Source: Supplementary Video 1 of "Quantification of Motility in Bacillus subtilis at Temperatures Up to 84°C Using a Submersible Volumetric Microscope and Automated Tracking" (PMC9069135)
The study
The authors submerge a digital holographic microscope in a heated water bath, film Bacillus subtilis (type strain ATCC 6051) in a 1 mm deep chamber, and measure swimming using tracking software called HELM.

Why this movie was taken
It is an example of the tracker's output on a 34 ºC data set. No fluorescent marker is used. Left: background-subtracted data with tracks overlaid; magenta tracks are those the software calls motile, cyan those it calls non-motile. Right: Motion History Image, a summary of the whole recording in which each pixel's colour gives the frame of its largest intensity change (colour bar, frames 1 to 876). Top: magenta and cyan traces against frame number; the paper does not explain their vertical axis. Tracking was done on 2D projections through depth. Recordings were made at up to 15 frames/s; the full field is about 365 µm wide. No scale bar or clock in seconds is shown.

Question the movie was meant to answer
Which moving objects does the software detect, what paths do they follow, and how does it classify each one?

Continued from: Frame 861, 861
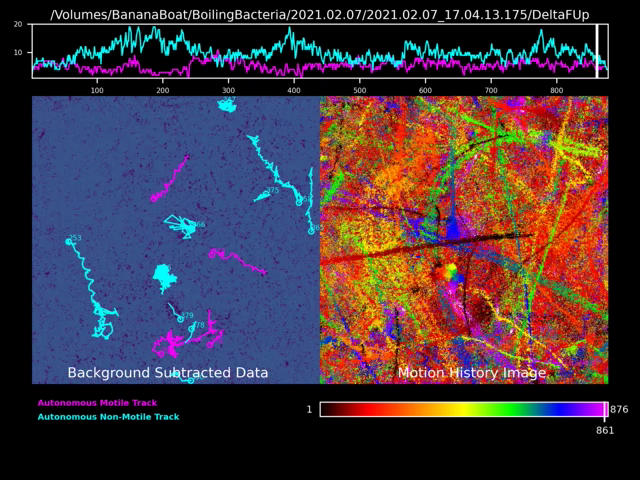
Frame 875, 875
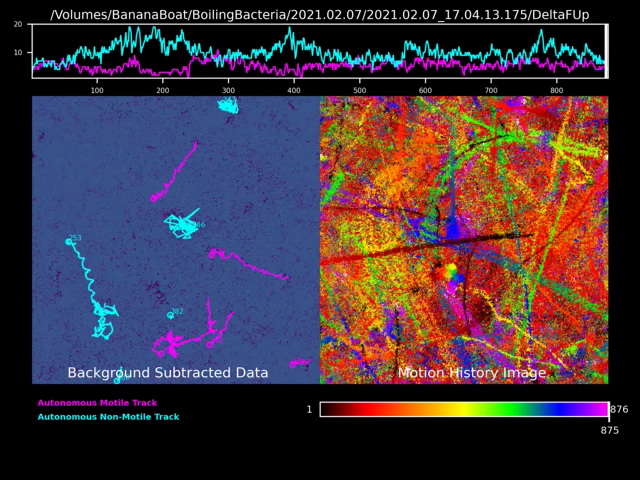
Five cells are still being propelled as the recording ends, about 0.9 s later at 15 frames/s. The motile cell right of centre gains about 30 µm sideways, the one left of centre climbs about 20 µm, and a third leaves the lower tangle diagonally at roughly 27 µm/s. None turns sharply, so their flagellar bundles probably stay formed. A path rising beside the third gains about 15 µm, slower but steady, though identities there remain uncertain.

The re-detected runner from the lower border advances until its "non-motile" track ends. A diffuse dark smudge then lies farther along its course, close beside the compact object's place, so that cell probably keeps swimming, perhaps out of focus. One "non-motile" upward swimmer reaches the side border and disappears, probably leaving the view; its neighbour's track ends mid-field without further progress.

The compact knot's track vanishes early in this interval, while the background is clear and just as the runner's smudge reaches its edge. The passing cell probably disturbed detection; nothing is seen to depart. Overall, "motile" finds many real runs, but "non-motile" cannot be read as proof of inactive flagella.

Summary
*Bacillus subtilis* swims by rotating a bundle of flagella. From other work, motor reversals loosen the bundle and reorient the cell; neither step is resolved here. At 34 ºC, over about 58 s (assuming 15 frames/s), single cells repeatedly ran at roughly 20–35 µm/s, a few up to about 45, in different directions, which rules out one uniform flow. For comparison, one study reports about 19 µm/s in liquid [PMC7298715], and killed cells in the companion 28 ºC recording drift at only about 2 µm/s. By clock 111 one cell had turned sharply, others had left jittered spots, and one had crossed much of the field. By 217 another had turned about 90° and resumed running. Between 459 and 625, long runs stayed nearly straight or gently curving, including one of about 160 µm near the lower border. Another cell ran downward for about 160 µm by 713 and continued until its track stalled by 829. Fresh runs followed at 855–875. A compact object stayed near one place until shortly after 861, its track briefly lost near 347. Background grain came in isolated flashes (153, 347, 625, 715) that neither tracked cell behaviour nor clearly created tracks; central fringes made some identities unreliable.

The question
The movie answers this partly. The software detects objects across the field, draws their 2D paths and gives each a label that does not change as its path grows. Motile tracks include convincing runs (217, 569, 713, 875), but also wandering tangles. Non-motile tracks include the compact object and short jitter, but also paths too long and directed for diffusion: a climb of over 100 µm by 347, the arc at 569 and the descent at 713–715. Fragmentation is one visible reason: a cell crossing mid-field by 111, and another entering from the side at 625–713, are broken into chains of short tracks, the second labelled motile first and non-motile later. Leaps at 155, 229, 349 and 719 are linking errors, identity swaps or fringe-jumping. The movie shows neither the classification rule nor independent truth, so accuracy cannot be measured; the authors' caption says tracks were hand-picked and re-classified where necessary. In their killed-cell tracker output at 84 ºC, a few dead objects are labelled motile and several drift straight in one shared direction, so straightness alone does not prove swimming. Differing headings are the stronger evidence here.

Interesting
Several cells jitter in place, then run steadily (by 111, 297, 347 and 855). This could be bundle formation after a long tumble or release from a surface. I am moderately sure of the change and unsure of its cause, since depth is hidden. Fluorescently labelled flagella and 3D tracks would test it.

Some paths undulate regularly: the motile cell at 347 and a slow non-motile track, clearest at 715 and 875. The body may wobble against its bundle, tracing a helix. Confidence is low to moderate, because noise or frame-rate aliasing could produce waves. Faster 3D imaging, alongside mutants with altered flagellar number, could test this.

The compact object is not fixed. In the motion history its times of change run in order around a small arc, a slow shift of roughly 10–20 µm over most of the recording. That is comparable to what diffusion with slight drift could give, so it is probably a non-swimming free cell or particle; a loosely tethered cell remains possible. Its slow shift also argues against strong flow at its depth. High-speed imaging before and after a proton uncoupler, with a motAB mutant for comparison, would show whether any of its motion is active.

